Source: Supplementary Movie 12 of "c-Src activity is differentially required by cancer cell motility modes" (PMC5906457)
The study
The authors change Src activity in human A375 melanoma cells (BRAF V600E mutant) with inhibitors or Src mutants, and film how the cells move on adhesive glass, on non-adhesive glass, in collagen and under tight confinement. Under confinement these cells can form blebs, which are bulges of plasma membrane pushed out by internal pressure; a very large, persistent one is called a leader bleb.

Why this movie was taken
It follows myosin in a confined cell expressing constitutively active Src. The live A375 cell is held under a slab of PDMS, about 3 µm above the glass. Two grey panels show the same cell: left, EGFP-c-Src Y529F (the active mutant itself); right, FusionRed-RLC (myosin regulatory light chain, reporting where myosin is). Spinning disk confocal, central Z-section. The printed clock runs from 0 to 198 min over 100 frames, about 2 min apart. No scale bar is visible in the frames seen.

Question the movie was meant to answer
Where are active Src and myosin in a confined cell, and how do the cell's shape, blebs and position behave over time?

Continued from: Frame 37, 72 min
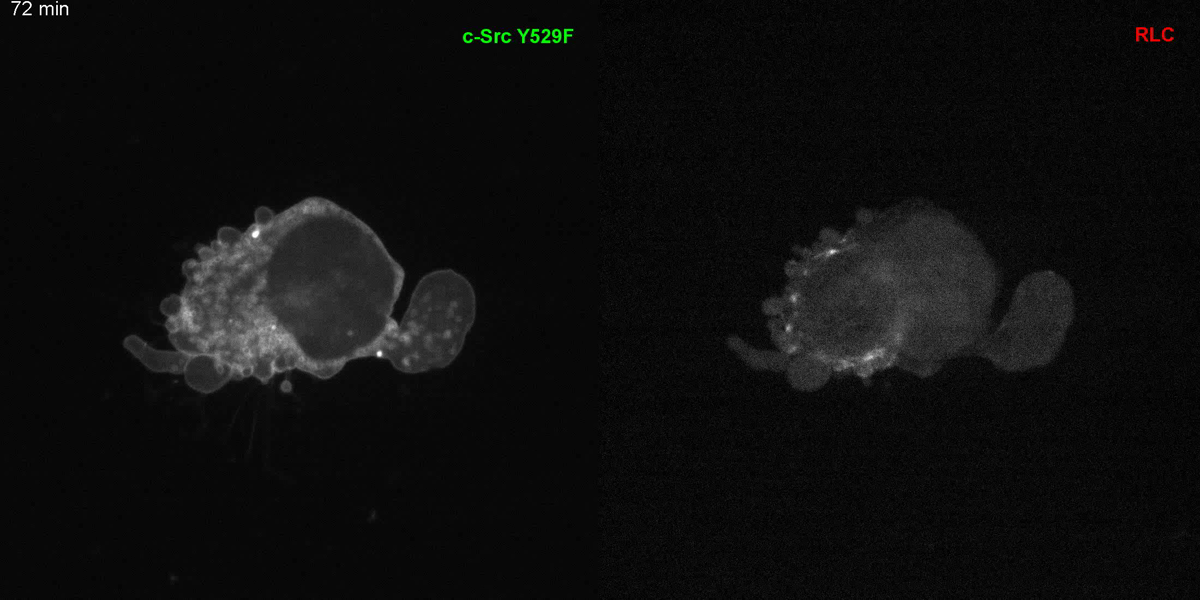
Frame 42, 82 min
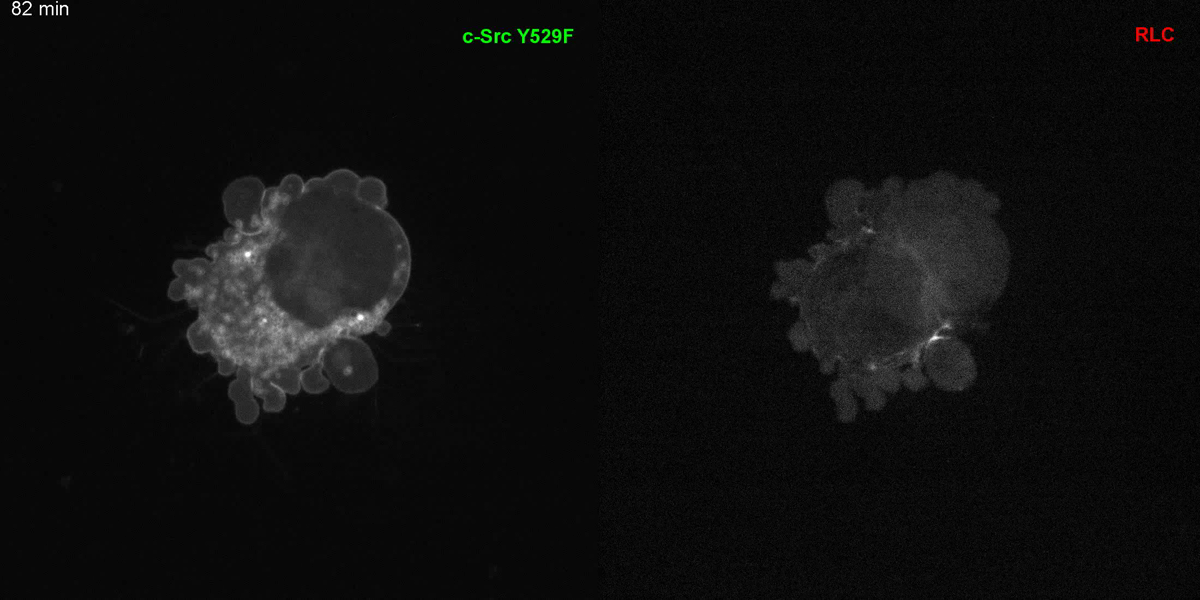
The cell loses its candidate leader bleb and returns to short-lived outlets. The granule-filled bleb shortens, its base widens, and by 80 min only a low bulge remains; by 82 min it has merged into a smooth body edge beside the clear area. No bright RLC bar crosses its base as it goes, so this outlet was probably absorbed by a broad, open connection and a re-forming cortex rather than cinched off at a neck.

As it shrinks, pressure vents nearby: by 78 min a long bleb has shot from an RLC-bright spot on the lower edge. It is shorter and broader by 80 min and round by 82, as RLC brightens into branched streaks at its neck, repeating the earlier constriction pattern. A hooked upper bleb likewise appears by 80 min and is short and round by 82.

RLC has faded around the granule-rich end and favours the lower edge. From 74 min a diffuse RLC band also crosses the clear area next to the granular body, and by 82 min it is about twice as bright as the clear cytoplasm beyond. The clear area therefore probably combines the nucleus with a new organelle-poor lobe. It bulges away from the myosin, but new blebs fringe its edge and none leads.

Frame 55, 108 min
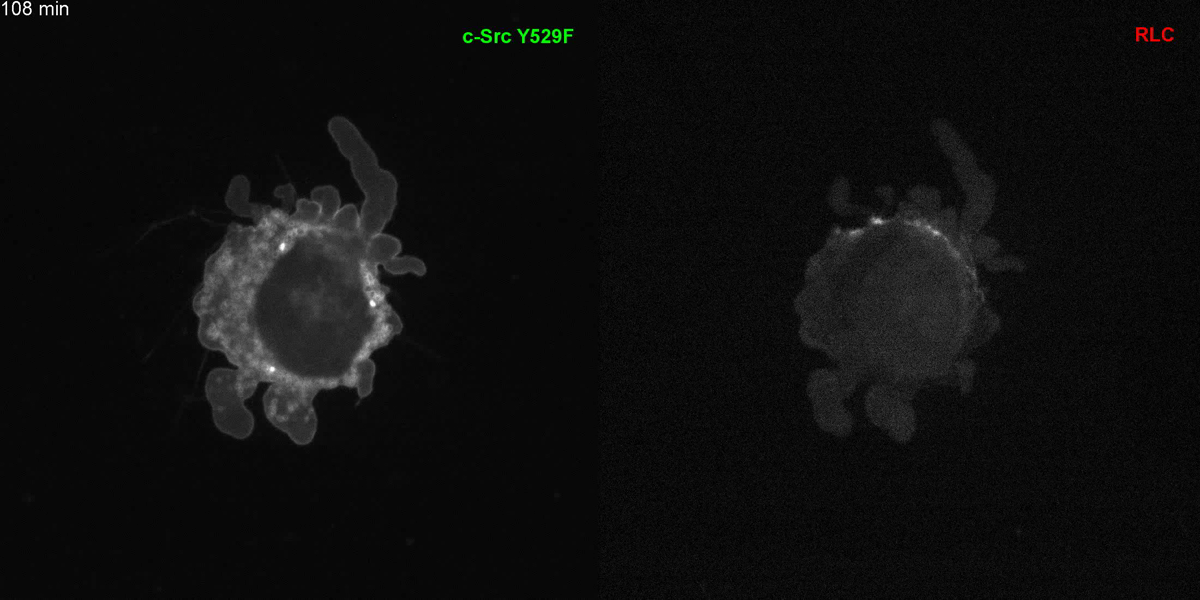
The cell has expanded and reclaimed a second broad lobe, repeating the 30-52 min cycle. By 86 min the organelle-poor side is a smooth, RLC-poor swelling, while cortical RLC patches line the granular body on both sides of its base, probably driving cytoplasm into weaker cortex. The RLC band joining these patches across the base is already there, and at 90-98 min it is two to three times as bright as the lobe. From about 90 min a round, darker nucleus can be told from the paler lobe beyond the band.

Only then does the lobe shrink, becoming fringed with blebs by 96 min. At 108 it is gone, the nucleus is nearly central, and RLC forms an arc beneath the new blebs there. Myosin at the base therefore precedes the emptying rather than arriving with it. Either cortex was rebuilt across the base, or the original cortex stayed behind when membrane lifted away as an exceptionally wide bleb; contraction there probably then excluded the lobe.

Large blebs meanwhile appear on several flanks, some carrying Src-positive granules, but none persists. The body has barely moved.

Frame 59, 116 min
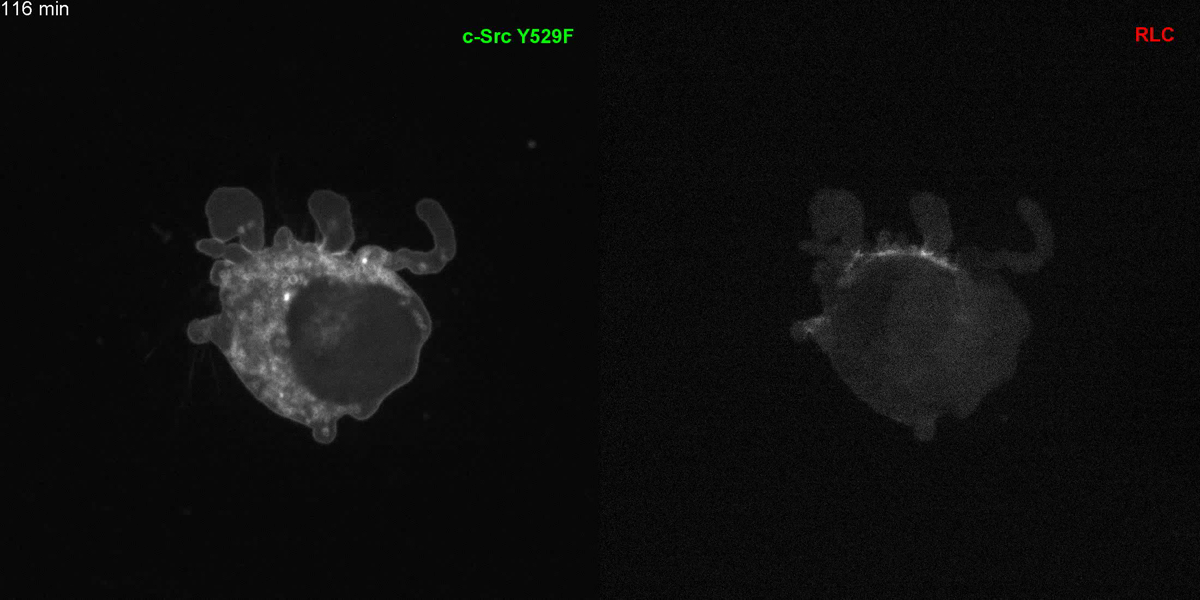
The cell regains a front–rear axis: the arc of myosin that closed off the lobe now acts as a contractile rear. RLC persists along this edge throughout, narrowing from 110 min to a continuous band beneath most of the blebs. The body and nucleus shift modestly away from it, and by 116 min the opposite edge is a smooth, RLC-poor bulge with most Src-positive granules displaced. Rear contraction probably drives cytoplasm into that weaker cortex, although the nucleus cannot be cleanly separated from clear cytoplasm there.

Blebs still turn over at the arc. One long bleb bends and rounds up by 112 min, another is out by 114 and a short, rounded one stands there at 116. Two more appear by 116 min, both holding granules. The lower-left bleb retracts more slowly, over about 8 min, leaving a remnant enriched in RLC, while its granule-filled neighbour merges into the body through a broad base without an RLC bar. Myosin therefore accompanies some retractions but not all. No leader bleb has formed.

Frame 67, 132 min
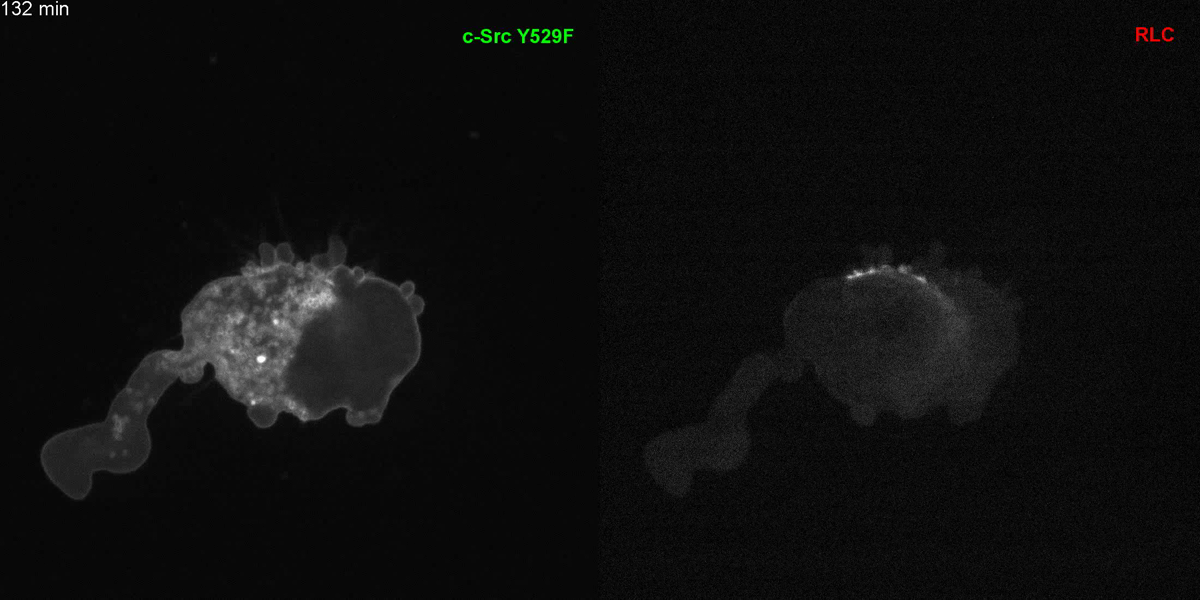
The cell holds its contractile side steady but now releases its pressure far from it, through the largest bleb in some time. Until 130 min vents stay near the RLC arc. A long bleb carrying Src-positive granules is out by 118 min, and a rounded, granule-filled one, probably its remnant, sits near that site at 122 and has nearly gone by 124. Others follow, and by 130 small blebs surround most of the body.

By 132 min a bleb about a body width long has shot from the granule-rich end, where RLC is weak. That end tapers toward the neck and its small blebs have vanished, probably because outflow relieved local pressure. Granules entered, and no RLC bar crosses the neck yet; its persistence is untested.

The arc breaks into bright spots between bleb bases from 130 min. RLC also extends from it as a diffuse band across the clear region, already visible by 120 min and about twice as bright as the cytoplasm beyond by 130. This is probably again a contractile boundary at the base of an organelle-poor lobe. The myosin-rich edge draws in modestly, leaving probable retraction fibres, but the body barely moves.

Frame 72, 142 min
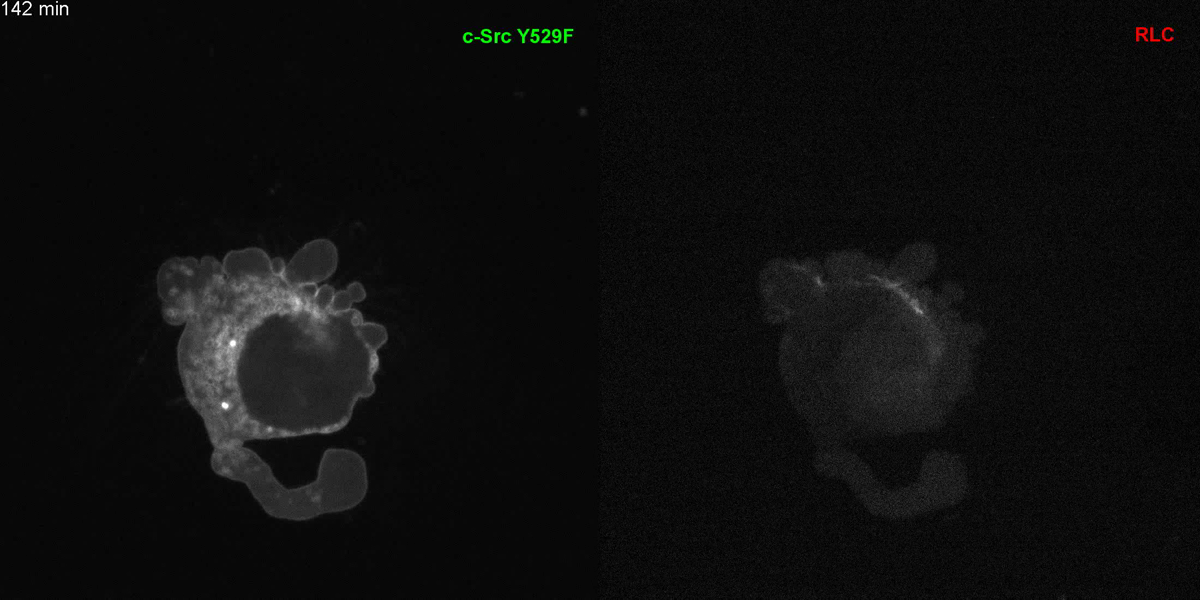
The cell fails to stabilise its far-side bleb, reclaiming it over about 10 min and then venting through a new site. The bleb is already shorter and broader by 134 min, and its base widens and fills with Src-positive granules. By 142 only a small, granule-holding remnant is left, and RLC appears at its neck late, faintly at 136-138 and clearly at 142, so constriction probably finishes this retraction rather than starting it. Its base also drifts along the edge toward the RLC arc. The line joining the two brightest granules in the body barely turns between 132 and 140 min, so cortical flow toward myosin, or uneven resealing at the base, fits better than rotation of the whole body.

RLC re-forms as a line beneath the blebs by 140-142 min, while the clear side draws inward and becomes fringed with blebs. The nucleus is now rounder and more enclosed by granular cytoplasm, so part of the earlier clear region was probably a lobe being reclaimed.

By 142 a long, hooked bleb has shot from the lower edge, away from the arc, with granules in its stalk and no RLC bar. The nearby edge smooths, probably from pressure relief. Net migration remains small.

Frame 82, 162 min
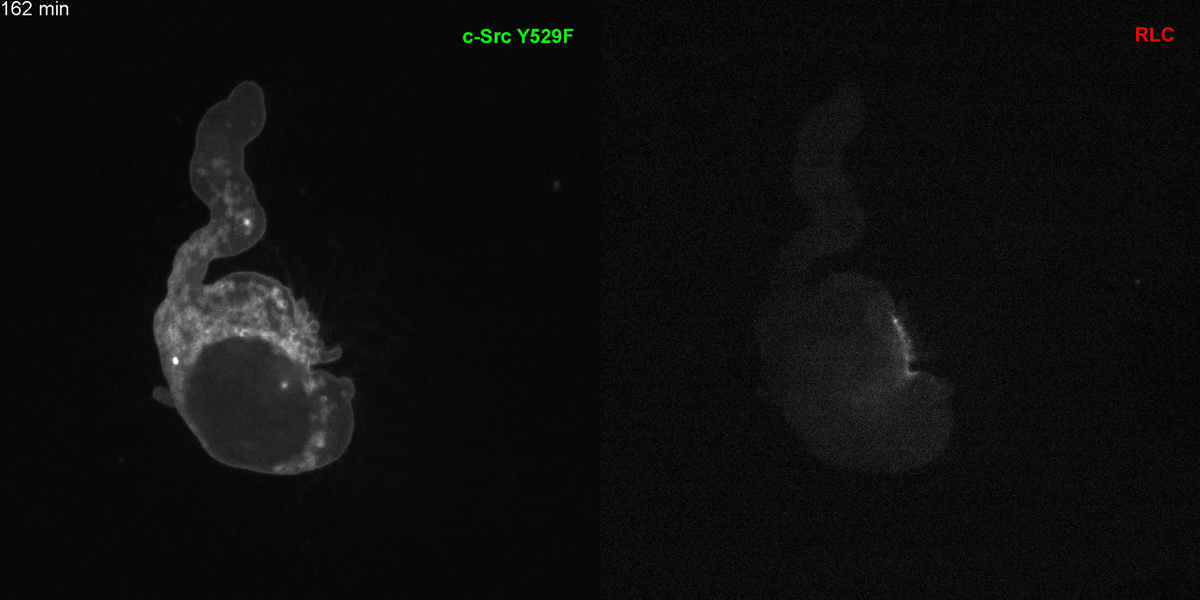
The cell converts a bleb into a broad lobe, and its nucleus follows. The hooked lower bleb shortens and swells into a granule-filled sac by 148 min. Its base widens without a bright RLC bar, the nucleus bends into it by 152, and by 156 the nucleus lies at and within the widened base, displaced by about a quarter of the body's diameter, with Src-positive granules beyond it. The lack of constriction probably kept the passage open while contraction elsewhere supplied pressure. So the barrier I proposed at 58 min depends on neck width: a wide base admits the nucleus.

RLC stays on the opposite shoulder, its arc shortening by 162 min to a line ending at the body-lobe notch. The body shifts modestly toward the lobe, but this is not sustained: by 162 the lobe is smaller and body and nucleus have moved partly back, so it does not lead.

Instead, a finger is out on the RLC-poor granular shoulder by 160 min, where only low bulges stood at 158, and by 162 a winding bleb longer than the body extends from there, probably the same one. It has taken in many granules, including a very bright one, and probably diverts pressure away from the lobe.

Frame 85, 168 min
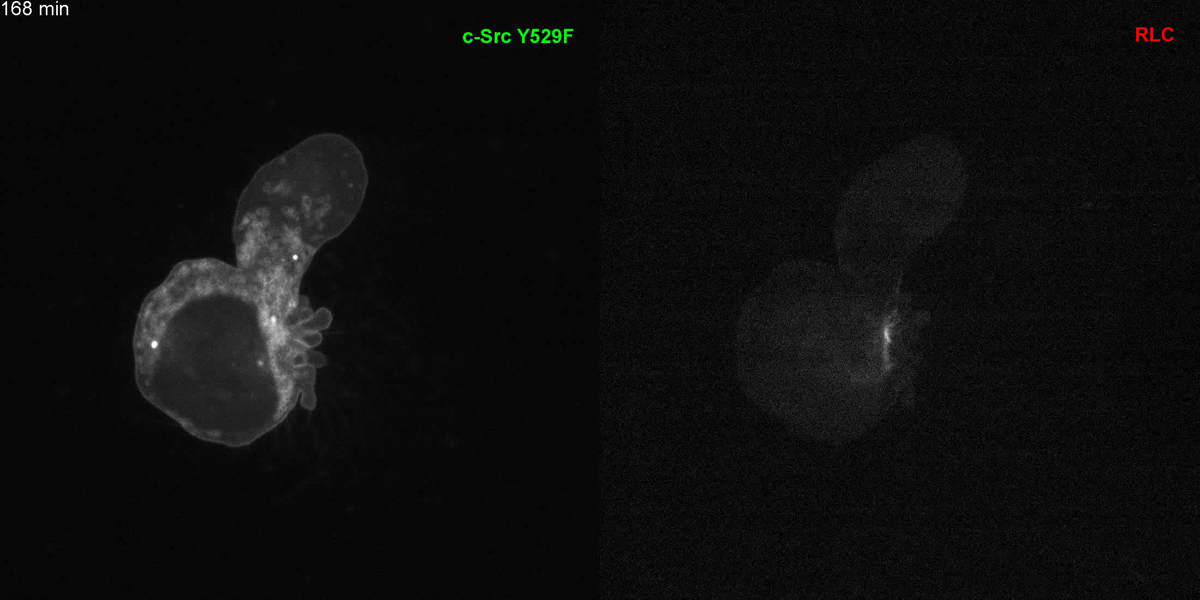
The cell is reclaiming its long bleb while its surface appears to flow toward the myosin-rich edge. The bleb shortens and thickens at each step, and its base travels from the far shoulder across the granular end to beside the RLC streak. The two brightest Src-positive granules support flow: the one in the body barely moves relative to the nucleus, while the one in the bleb approaches the neck. Whole-body rotation is therefore less likely, though uneven resealing at the bleb's base could also contribute.

RLC contracts to a short, bright streak, from which finger-like blebs fan out by 168 min, as if cortex were gathering there. A faint RLC line also reaches the bleb's near side, but no bar crosses its broad, granule-filled base.

The lobe beyond the RLC-rich notch is largely absorbed by 166 min. The nucleus shifts by about a fifth of the body's diameter, partly away from the myosin, exposing probable retraction fibres, and partly toward the bleb-bearing end and away from the emptied lobe; the opposite edge smooths by 168. Rear contraction, the lobe's collapse and cytoplasm returning from the bleb could all contribute, and the movie does not separate them.

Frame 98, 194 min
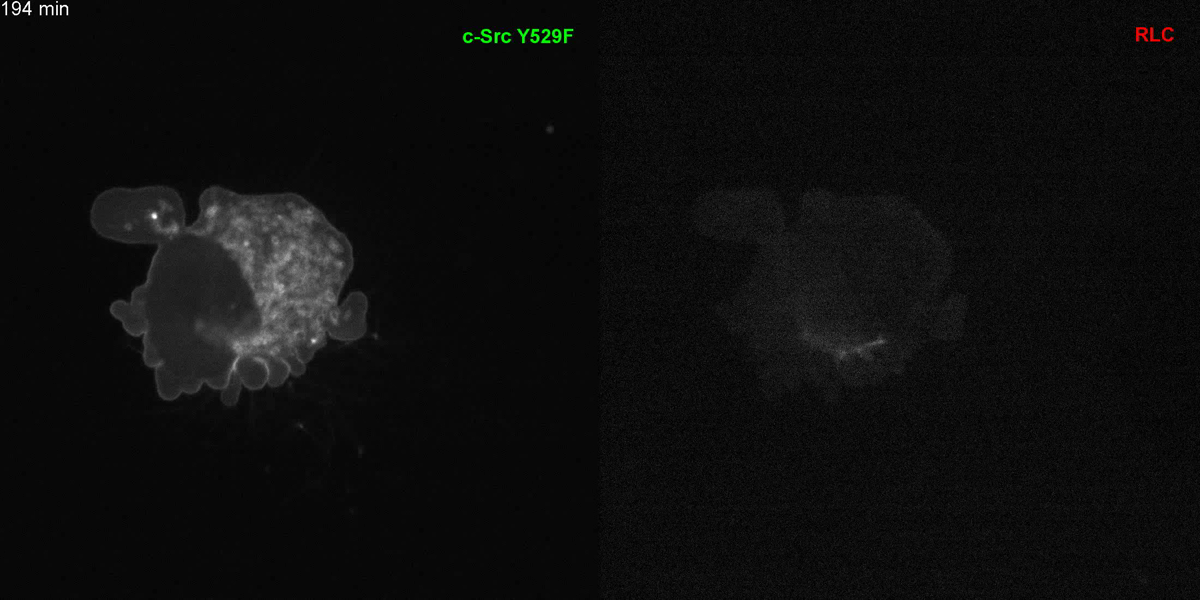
The cell takes back its big bleb, opens another clear lobe, then turns. The bleb merges into the body by 174 min through its broad, granule-filled base. Meanwhile the clear area divides into a mottled part beside the granules and a uniform zone fringed with low blebs, so it probably again combines nucleus and organelle-poor lobe.

RLC stays beside the blebs through 176 min, then shifts to the lower edge. By 186-194 it runs as an arc beneath the granules and into the clear area, two to three times as bright as the cytoplasm beyond, and faint Src signal crosses there too. This resembles the boundary at 90-108 min, but the clear area changes too little to show that the lobe is being reclaimed.

New outlets remain brief: a hooked, granule-free bleb at 176, and a long one, out by about 182, that holds granules, is round by 190 and nearly gone by 194. Another takes the brightest granule by 190, then shortens.

Between 172 and 184 min that granule turns roughly 70° clockwise and the granular cytoplasm turns the same way, so body rotation is now likely. RLC travels about 105° in that sense by 192, so myosin probably also shifts along the edge. No leader bleb forms.

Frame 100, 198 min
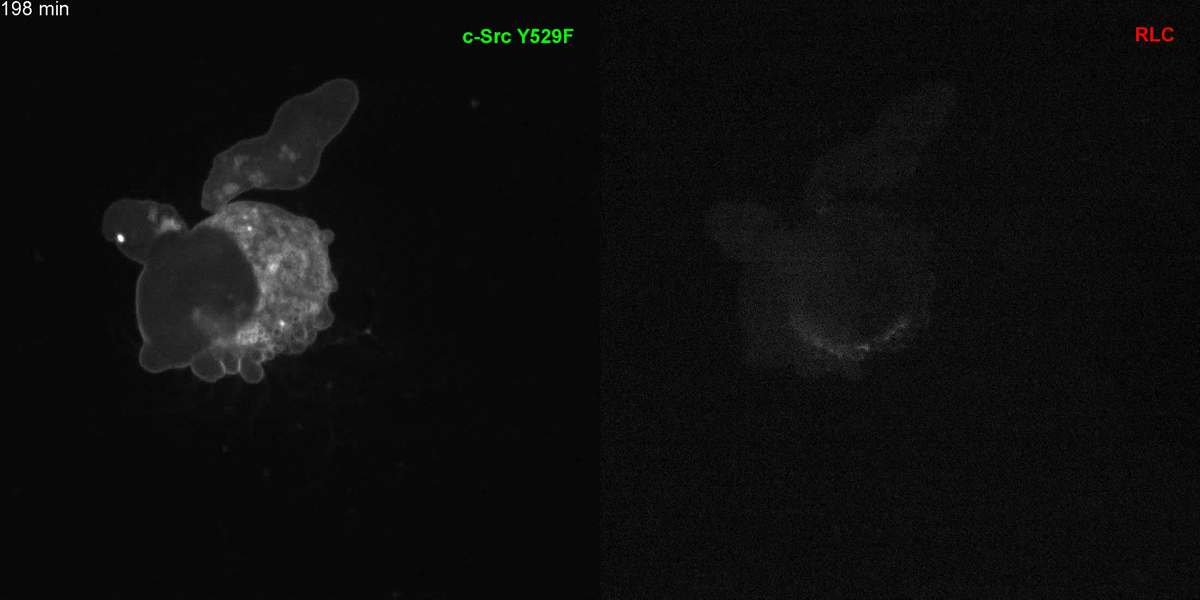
The cell ends the movie by venting opposite its contractile edge once more. By 196 min a hooked bleb about a body width long has shot from the granule-rich shoulder, where only a low bulge stood. Many small blebs disappear and the edges smooth, probably because the outflow relieved pressure. By 198 min the bleb has straightened and broadened without clear shortening. Src-positive granules occupy its basal half, and RLC stays diffuse inside, with at most a small spot and no strong bar at the narrow neck. The movie ends too soon to test its persistence.

RLC spreads into a longer arc beneath the granules and into the clear area, and small blebs crowd beneath it again by 198, suggesting renewed pressure. The body draws slightly away from this edge. The clear lobe remains, with a smoother edge. The older bleb shortens, but its brightest granule moves to the neck and then back outward, so cytoplasm there does not simply drain.

Over 198 min, myosin persistently reorganised while outlets changed; the body ends about 0.3 of its diameter from where it began, and no sustained leader bleb or directed migration developed.

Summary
This confined melanoma cell behaves as a pressurised bag: cortical myosin probably raises pressure, and cytoplasm escapes where cortex is weak. At 0-30 min, large blebs appeared within one 2-min interval, then mostly shortened, rounded and disappeared within about 10 min, often with RLC concentrated at their necks. RLC also formed a longer-lived arc along one body edge, beneath many blebs. Over the first 50 min this arc moved largely because the body's contents and myosin turned together, by roughly 90-115°; at 172-192 min they turned the other way.

The cell also made broad, RLC-poor lobes beside the nucleus, with a diffuse RLC band across their base. It reclaimed one at 30-52 min and another at 86-108 min. Polarity was temporary: a granule-filled candidate leader bleb at 72 min merged into the body by 82. A large bleb at 132 min was mostly reclaimed by 142, and another widened into a lobe by 148-162. The long bleb of 162 min merged by 174. The last, at 196-198 min, was not followed long enough. The body centre wandered by at most about half its diameter and ended about 0.3 diameters from its start.

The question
The movie answers this clearly for location and behaviour, partly for mechanism. Active Src outlines the body and bleb membranes and fills cytoplasmic granules, which enter some blebs (0, 72, 132, 198 min). Myosin concentrates in arcs and spots at the body edge and bleb bases, while large blebs show no clear RLC rim (16, 26, 62 min), though a thin cortex could hide in the diffuse signal. RLC falls to about one sixth of its starting level while Src keeps most of its signal, so RLC probably bleaches and its weak late signal is less conclusive. Large blebs form repeatedly but none persists as a leader bleb.

This cannot be credited to active Src. In the companion confined-cell movie with labelled RLC and F-actin but no Src construct, the brightest cell also cycles blebs over RLC-rich bases, while a neighbour keeps one large bleb with RLC at its neck for over 100 min. Pressure was not measured.

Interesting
1. Myosin partitions lobes. An RLC band, about two to three times the lobe's brightness, crosses the clear area while lobes are still large (30 and 90 min) and before they empty. It may be cortex left behind under a very wide bleb, or new cortex. The pattern is clear, the cause uncertain. The nucleus is unlabelled. Test: add DNA, F-actin and membrane markers, then ablate the band.

2. Blebs may retract in two ways. Narrow-necked blebs often gain an RLC bar (26 min), whereas wide, granule-filled ones can merge without one (72-82, 162-174 min). Neck width may decide whether organelles return or a lobe forms. Confidence is moderate. Test: measure neck width, RLC and outcome in many cells at second-scale sampling, with local myosin inhibition.

3. The cell probably both rotates and flows. Granules, cytoplasm and RLC turn together at 0-50 and 172-184 min, whereas at 132-140 and 162-168 min bleb bases slide toward myosin while interior granules barely turn. Confidence is moderate for rotation and lower for flow, because cortex is not tracked. Test: track cortical actin, surface beads and nuclear landmarks together.

